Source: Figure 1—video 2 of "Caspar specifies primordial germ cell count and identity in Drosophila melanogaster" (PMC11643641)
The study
Casp, the fly orthologue of human FAF1, was known as a negative regulator of the immune response. The authors ask what it does in early development, using a piggyBac insertion in the 5' regulatory region of the gene, which they call casp lof (loss of function).

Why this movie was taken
It is one of three live recordings, of w1118 (control), casp lof (this file) and casp lof/Df (the allele over a deficiency). One whole casp lof embryo is filmed; the caption does not spell out the mother's genotype, but it is probably laid by a homozygous casp lof female. The embryo was dechorionated, kept in its vitelline membrane and covered with halocarbon oil. Transmitted bright-field light at 20X, no fluorescent marker, a single constant focal plane, one panel. One image every 5 min; the printed clock, read as hours:minutes, runs from 00:00 to 08:15. Scale bar 32 µm. The orientation of the embryo is not stated.

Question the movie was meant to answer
How does a casp lof embryo develop over these hours, and how does its form change?

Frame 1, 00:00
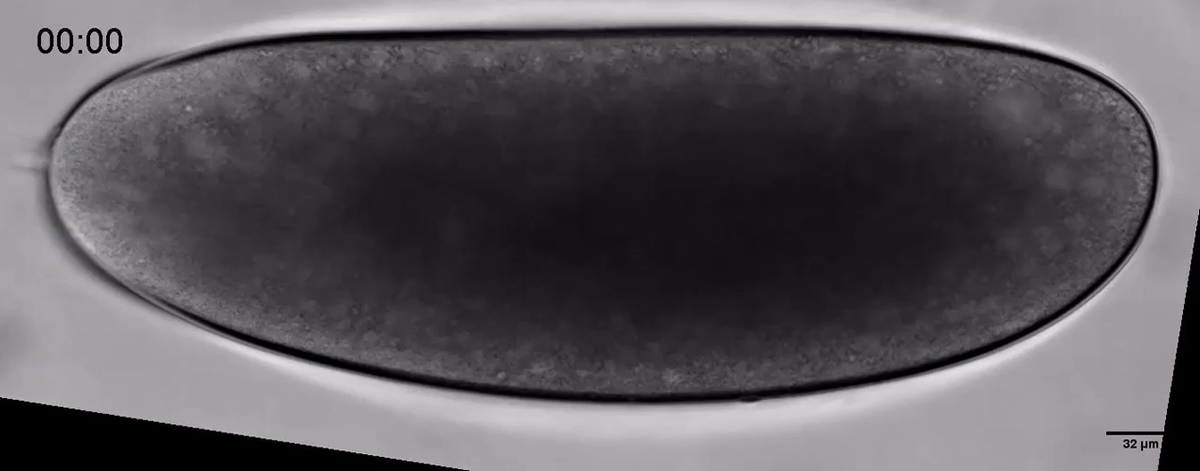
This is a single Drosophila embryo at the stage when it is still one large cell: a yolk-filled syncytium enclosed in its vitelline membrane. In normal embryos, nuclei divide rapidly without cytokinesis, running on maternal RNA and protein, and most migrate outward to the cortex. Pole cells, the germline founders, bud at the posterior, and membranes then grow in between the cortical nuclei to make the cellular blastoderm, which gastrulates. Casp resembles FAF1, an adaptor in ubiquitin-dependent protein turnover, so reducing the maternal supply could disturb any of these steps; the movie asks where this embryo departs from that course.

Here the embryo appears to be in early cleavage. Light-scattering yolk makes the interior opaque and grades into granular, clearer peripheral cytoplasm, with no palisade of cells, furrows or distinct row of nuclei at the cortex. The nub on the narrower end is probably the micropyle, marking anterior; the blunter end would then be posterior, and the flatter side dorsal. No pole cells stand out at that posterior end, where the cytoplasm still fills the membrane closely. Nuclei are therefore probably still deep, although bright field cannot show them through yolk, and one frame cannot establish fertilisation or normal division.

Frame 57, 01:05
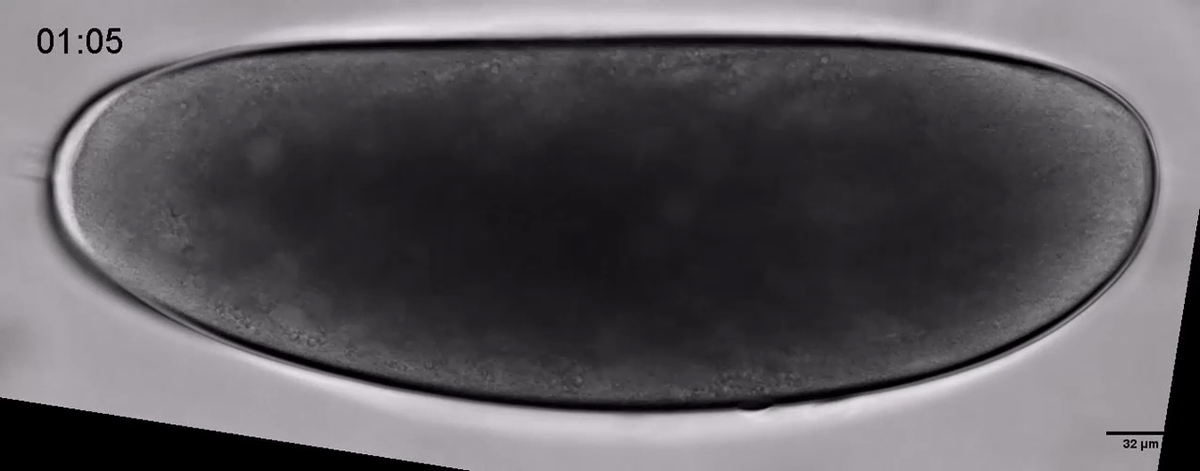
The embryo is still a syncytium, and its surface has now pulled back from the vitelline membrane at the probable anterior pole. A fluid-filled crescent is absent at 00:40, opens thinly at 00:45, is clear by 00:55 and persists to 01:05, so it is more than a passing contraction. In normal embryos, the cytoplasm retracts like this during early cleavage, through actomyosin contraction and probably fluid release; here it fits stage 2.

The interior is also being stirred, with a rhythm. The posterior cytoplasm turns from coarse granules to a finer, clearer cap at 00:20, 00:40 and 01:05, and the dorsal surface dimples briefly at 00:30 and 00:45. In other work, mitotic cycles drive cortical contractions and flows that spread nuclei along the embryo (PMC10645513), so cycling is probably under way. Normal early cycles take under ten minutes (PMC3616919), though; a return every 20–25 min means slowed cycles or contractions not tied to division.

No pole buds or cortical nuclei are visible. So far nothing demonstrates a casp lof defect; starting age and temperature are unknown.

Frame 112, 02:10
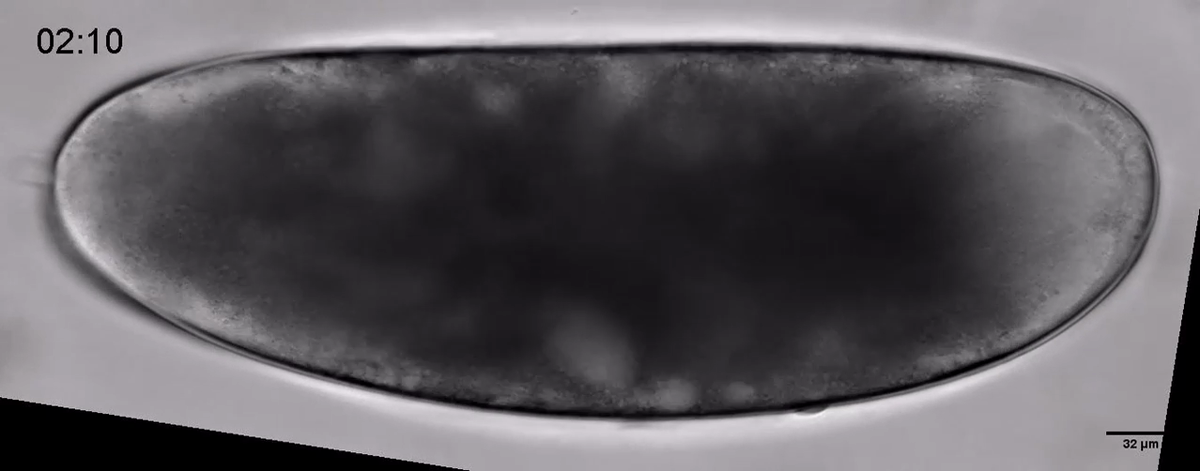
The embryo is still one undivided syncytium, but its rhythm breaks and its yolk separates in a patchy way unlike blastoderm formation. First the cortex contracts locally: a dorsal indentation behind mid-length at 01:10 runs forward to the anterior end by 01:25, about 15 µm/min. The anterior gap is then widest, about 14 µm, at 01:30–01:45 and has closed by 01:55. The posterior clears once more at about 01:35 but no longer recovers its granules. By 01:55 a yolk-poor region appears there, ventrally first, and by 02:10 it lies under most of that pole beneath a thin granular rim; pale pockets also collect near the mid-ventral surface.

About an hour after the stage 2-like retraction, a normal embryo near 25 °C should have pole cells and cortical nuclei. Neither is visible, although the w1118 film shows pole cells and a cell palisade plainly in the same kind of light. Cycles have therefore probably stalled, or nuclear spreading and anchoring has failed; nuclear migration defects are reported in early casp lof/Df embryos (PMC12352277). A contractile cortex can still move yolk without orderly divisions, so an unfertilised egg remains possible, as does slow development.

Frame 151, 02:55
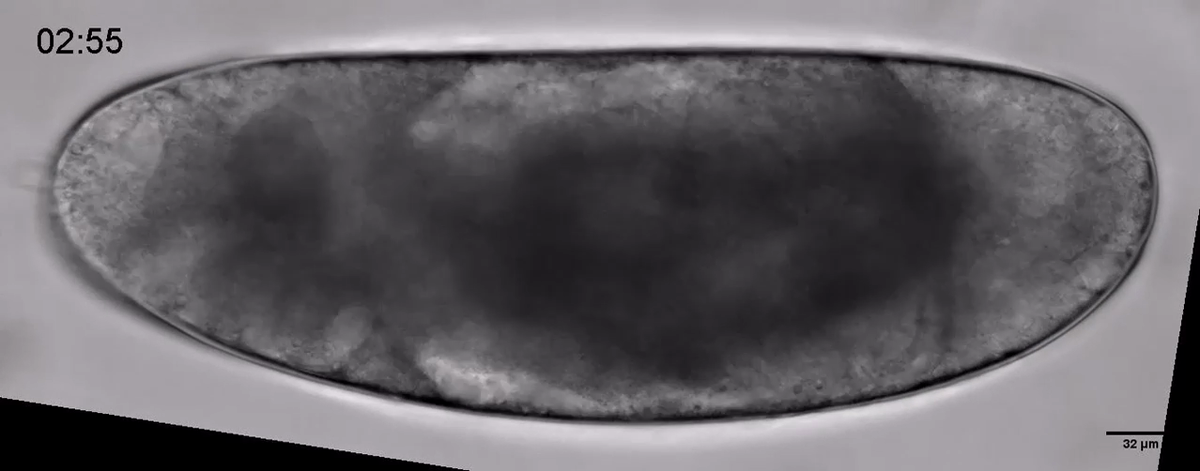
The syncytium is losing its internal layout: yolk and cytoplasm now separate into large, shifting domains instead of a central yolk ringed by nuclei. The yolk-poor posterior region acquires a smooth, rounded edge by 02:25, spanning roughly a sixth of the embryo's length. It appears smaller through 02:30–02:45 and is no longer distinct at 02:55. It is far too large for a pole cell or nucleus and is probably yolk-free cytoplasm. Where its edge meets the surface at 02:35–02:40, the cortex is pinched in by small notches, so a cleft or contractile band may bound it rather than a free droplet; bright field cannot prove a membrane.

From 02:40 the once-opaque interior thins and the periphery coarsens. By 02:50 dense yolk forms a main central-to-posterior mass, capped by a smooth arc at each end, and a smaller anterior one; pale granular lobes lie along the mid-dorsal and mid-ventral surfaces by 02:55. Failing cortical and cytoskeletal organisation probably lets the yolk move this freely. No cellular blastoderm is visible, so arrest with disorganisation now seems likelier than merely slow development. Non-fertilisation remains possible, and continued movement does not prove viability.

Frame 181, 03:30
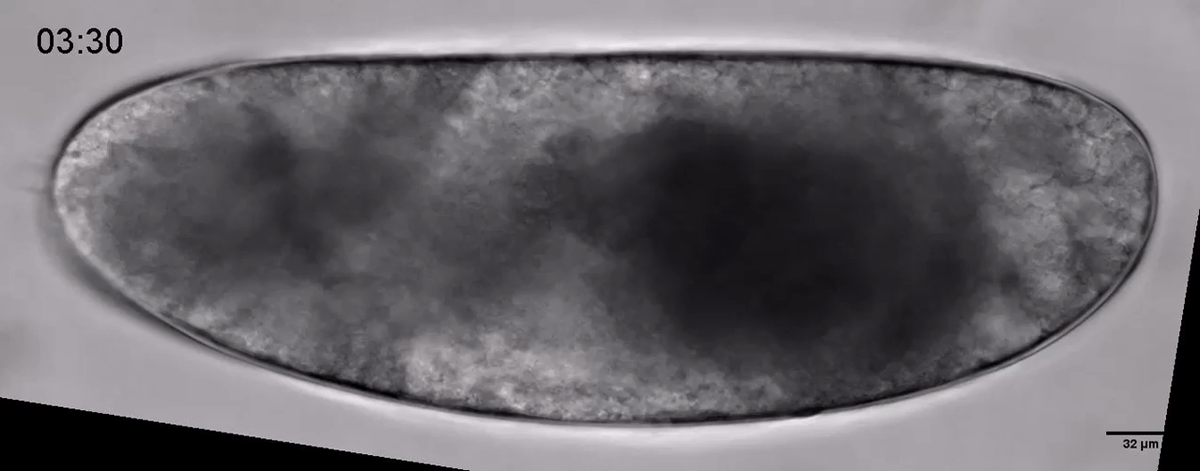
The embryo still builds no blastoderm, and its yolk and cytoplasm keep flowing past each other as large masses. The pale ventral lobe shows this is bulk movement: its anterior edge shifts about 35–45 µm toward the posterior between 03:00 and 03:10, holds until about 03:15, then returns by 03:25. The dorsal lobe stays nearly in place, so the whole embryo is not simply rolling. Residual, uncoordinated cortical contraction could drive such reversals, though passive flow is possible.

The largest change comes after 03:20: the middle of the embryo clears, and the densest yolk is left as a compact mass in the posterior half, with a fainter anterior remnant. Several lobes have sharp, curved edges, and fine lines now cross the pale posterior cytoplasm. These could be abnormal membranes or clefts between coagulating material; they form no regular epithelium, and no pole cells are recognisable. The surface still fills the vitelline membrane, so there is internal disorganisation without visible collapse. This strengthens the case for arrest, but not for its cause.

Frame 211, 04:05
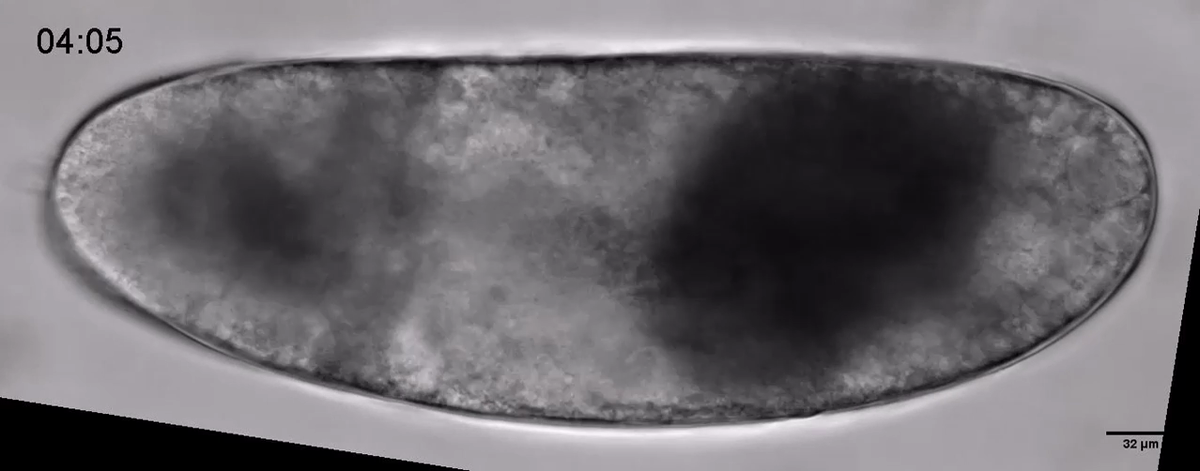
The embryo's yolk is separating into two bodies with a yolk-poor belt between them, rather than being enclosed by a cellular layer. The posterior mass's anterior front withdraws about 60 µm, mostly by 03:50, while its rear edge stays nearly fixed. The mass also reaches the dorsal surface by about 03:45, so it is shortening along the axis and spreading across it. The dorsal and ventral pale lobes now join through the cleared middle, and by 04:05 the anterior remnant is a more distinct clump. Unlike the earlier back-and-forth flow, this is a slowing, one-way shift, probably yolk aggregating or being squeezed by a weakly contractile cytoplasm.

Near the posterior pole, a dark rounded body stands out at 03:40 but not afterwards, and paler rounded domains with fine borders follow. At roughly 30–40 µm, they are too large for pole cells and are probably yolk or cytoplasmic compartments; true membranes remain unproven. The surface stays intact with no blastoderm, which favours continuing disorganisation over recovery.

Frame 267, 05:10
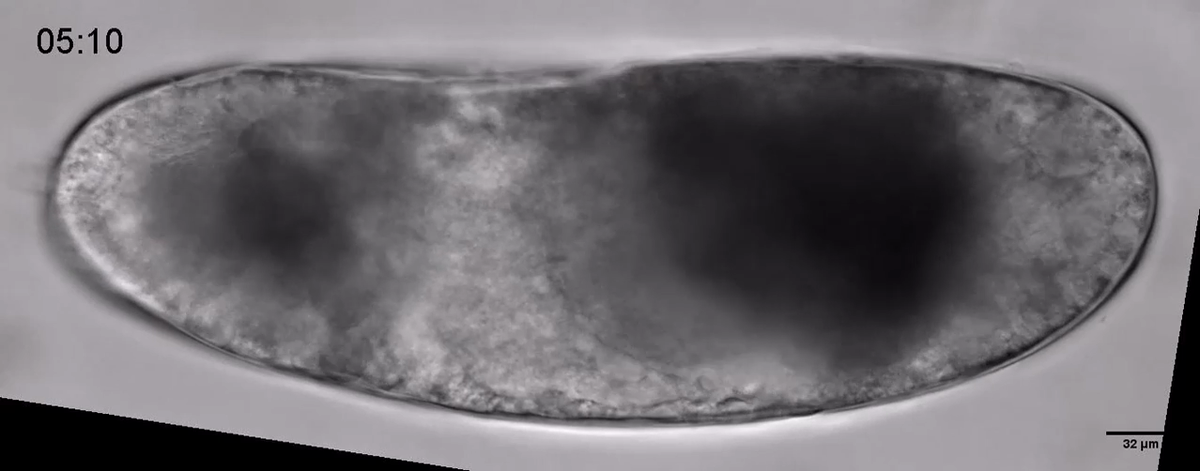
The embryo is now starting to cave in as well as staying disorganised inside. Its dorsal outline, still smooth at 04:05, flattens by about 04:35, dips by 04:45, and by 05:10 is about 12 µm inward across a third of its length, over the yolk-poor belt. The envelope itself seems to buckle, so the egg has probably lost water and turgor. A contracting cortex could pull it in too, but no epithelium is visible to fold. The w1118 control, although it has gastrulated, also sinks dorsally from about 05:10–05:30, so the dent is probably a mounting or imaging effect and says little about Casp. Along the mid-ventral surface, the cortex becomes ragged and fissured.

The posterior yolk pivots rather than simply spreading. From about 04:30 its dorsal front turns and advances, about 40 µm between 04:45 and 05:10, while its ventral front keeps withdrawing until about 05:00. A smooth-edged, paler domain appears beneath the advancing part. The earlier one-way shift has therefore reversed on one side only, and the anterior clump barely moves, so the flow is local, probably driven by the buckling surface or residual contraction.

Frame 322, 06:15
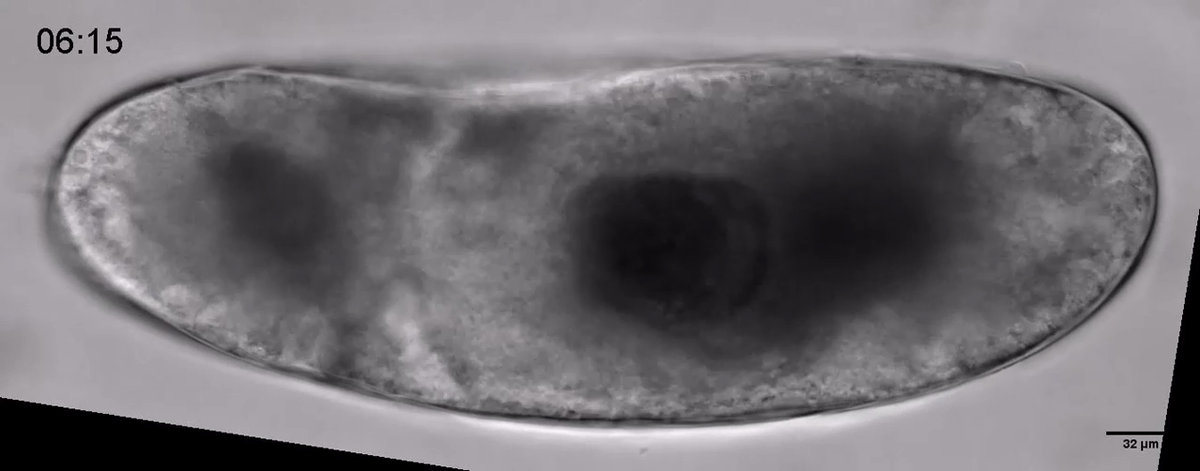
The embryo's posterior yolk is now splitting into subdomains, while the cave-in continues more slowly, from about 12 to 18 µm deep. The yolk's ventral front comes forward again by 05:20, its centre thins briefly and refills by 05:30, and the front of the mass condenses by 05:40. By 06:00 this is a sharply outlined, rounded body, roughly 90 by 65 µm, and by 06:15 curved bands mark its rear, where it borders the more diffuse remaining yolk. It is far too large for a cell; it is probably coalescing yolk, perhaps bounded by membrane or gelled cytoplasm, though it may partly have moved into focus.

Yolk also leaves the dorsal periphery behind the dent, exposing a granular rim without distinct cells. The ventral cortex looks smoother, so its earlier fissuring was not a steady breakdown.

A pale, interrupted cleft crosses the embryo about a third of the way from the anterior. This is near where a cephalic furrow would form, but no folding epithelium is visible, so a seam between yolk domains is likelier. Continued disorganisation still fits best.

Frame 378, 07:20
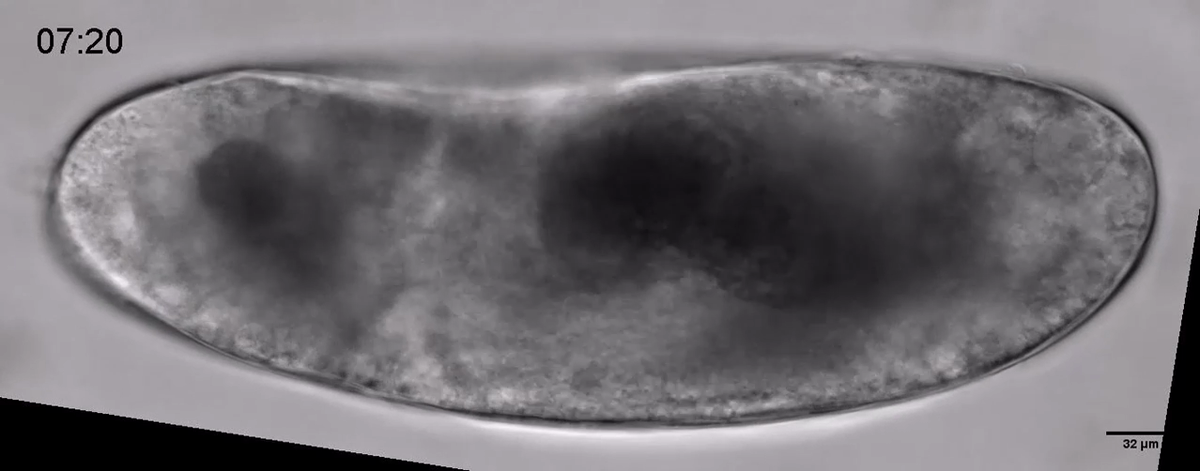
The embryo's yolk is still being reshuffled, so its cytoplasm has not set solid, but none of this movement builds tissue. The rounded yolk body slips about 30 µm rearward and blurs from 06:15 to 06:35 as yolk spreads along its ventral side. A separate lobe rises from the front of the mass at about 06:30 and bulges toward the dorsal surface by 06:40, while the older body is still visible behind it at 06:55. By 07:20 that lobe is a dense body of roughly 95 by 70 µm just behind the dent, and the ventral side beneath it has cleared. Such remodelling makes a stable, membrane-bound compartment less likely; these are probably yolk aggregates pushed by residual cortical contraction, or passively coalescing and moving through focus.

The anterior clump condenses a smooth ball about 40 µm across by 06:55, which persists. The pale cleft becomes diffuse without folding inward, further weakening a cephalic furrow. The dent hardly deepens further, and no epithelium or germ band is recognisable, so developmental arrest remains likeliest.

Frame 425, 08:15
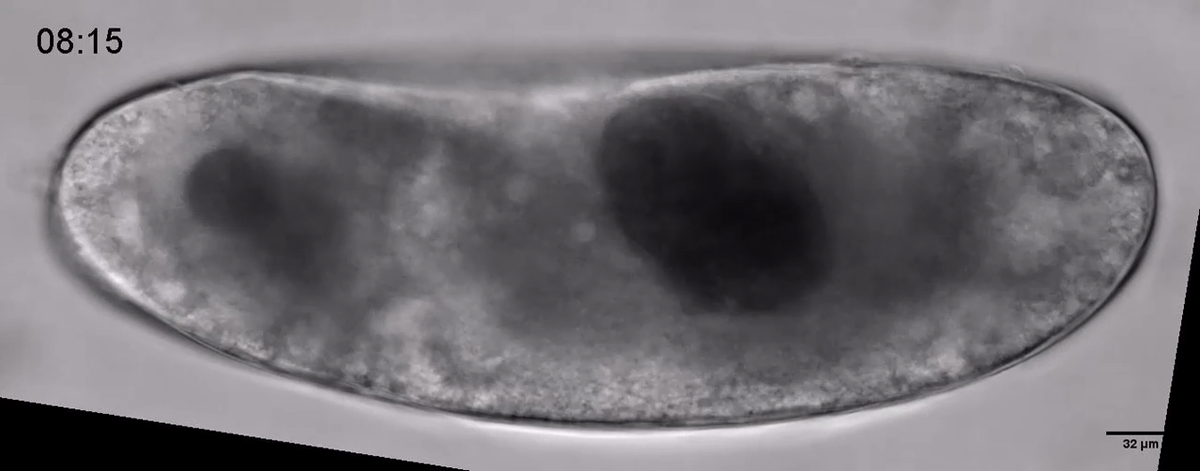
The embryo's yolk is gathering into one compact body, still without making tissue. At 07:25 the dorsal lobe and the older body behind it share one continuous outline about 125 µm long, so they have probably coalesced, although overlap in depth could look the same. The body shortens and becomes rounder by 07:45, its front having drawn back about 20 µm. By 07:55 it is an oval tilted from the dorsal surface toward the ventral rear, and it largely holds that shape to 08:15, roughly 95 by 65 µm, as diffuse yolk behind and below it thins. A free liquid drop would relax to a sphere, so gelled yolk or confining cytoplasm is likely.

In normal embryos yolk is later enclosed by midgut, but no gut wall, germ band or segments are visible here. The anterior clump and dorsal dent barely change. The film therefore ends with an apparently arrested, disorganised embryo. The w1118 film, by contrast, passes from blastoderm through gastrulation within about an hour, but comparing films cannot distinguish failure caused by Casp loss from non-fertilisation or damage; that needs staining for nuclei.

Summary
An early fly embryo is a yolk-filled syncytium. Normally, nuclei multiply, spread to the cortex and become enclosed as a blastoderm, which gastrulates, while pole cells form at the posterior. This embryo begins plausibly: at 00:00 opaque yolk fills the interior beneath granular cytoplasm, the posterior clears every 20–25 min (00:20, 00:40, 01:05), and from 00:45 the surface retracts anteriorly, as in stage 2. A dorsal indentation then runs forward (01:10–01:25) and the rhythm breaks. By 02:10 the embryo departs from the normal course, with a large yolk-poor region at the posterior and pale pockets ventrally. After 03:20 the middle clears, and by 04:05 the yolk lies in anterior and posterior masses. The dorsal side dips from about 04:45, more slowly after 05:10, and hardly at all after 06:15. The posterior yolk keeps remodelling and ends by 07:55–08:15 as a compact oval body. Residual cortical contraction probably moves the yolk, though passive flow and coalescence could contribute. Distances use the full scale bar of the matching control film, because this one runs into the dark border; the embryo is then about 505 µm long.

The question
The movie partly answers the question. This casp lof embryo forms no recognisable pole cells, blastoderm, gastrulation furrow, germ band or segments in over eight hours; its form changes through yolk segregation and a dorsal cave-in. The departure is suspected at 02:10, strong by 04:05, and unrelieved at 06:15 and 08:15. The w1118 film starts later, already with pole cells and a cellularising blastoderm, and gastrulates by about 01:05, so such structures would have been visible here. The casp lof/Df film likewise shows no clear cell palisade and settles into separate yolk bodies. Arrest with disorganisation is therefore the best reading. The film does not show why: nuclei are invisible, fertilisation is unproven, and temperature is not given. Other work reports nuclear division and migration defects in early embryos laid by casp lof/Df mothers, yet casp lof embryos also reach blastoderm, some then failing to gastrulate (PMC12352277). This embryo is thus either severely affected or possibly unfertilised; one embryo cannot attribute arrest to Casp loss.

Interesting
1. The posterior loses its yolk before the rest of the embryo (01:55–02:45), and its rounded edge meets notches in the surface. Nuclear spreading or cytoskeletal organisation may fail there, possibly disturbing germ plasm. The clearing is certain; the cause is a guess. Imaging labelled histone, microtubules and actin, with Vasa staining, would test it.

2. The early rhythm is slow, 20–25 min against under ten for normal early cycles (PMC3616919), and ends as yolk segregates. It may be a slowed cell-cycle oscillator or contraction without nuclear division. The recurrence is clear but rests on a few repeats sampled every 5 min. Faster imaging of histone and a Cdk1 or myosin reporter, in casp lof, control and unfertilised eggs, would separate these.

3. Yolk settles into separate anterior and posterior bodies, and the posterior one stays oval. This could reflect gelled yolk or confinement by cytoplasm. I am confident of the segregation, less so of the mechanics. Membrane and yolk labels imaged in depth would test for boundaries, and unfertilised wild-type eggs would show whether this is generic breakdown. The dorsal dent is less informative, because the control sinks similarly, probably through water loss in this preparation.

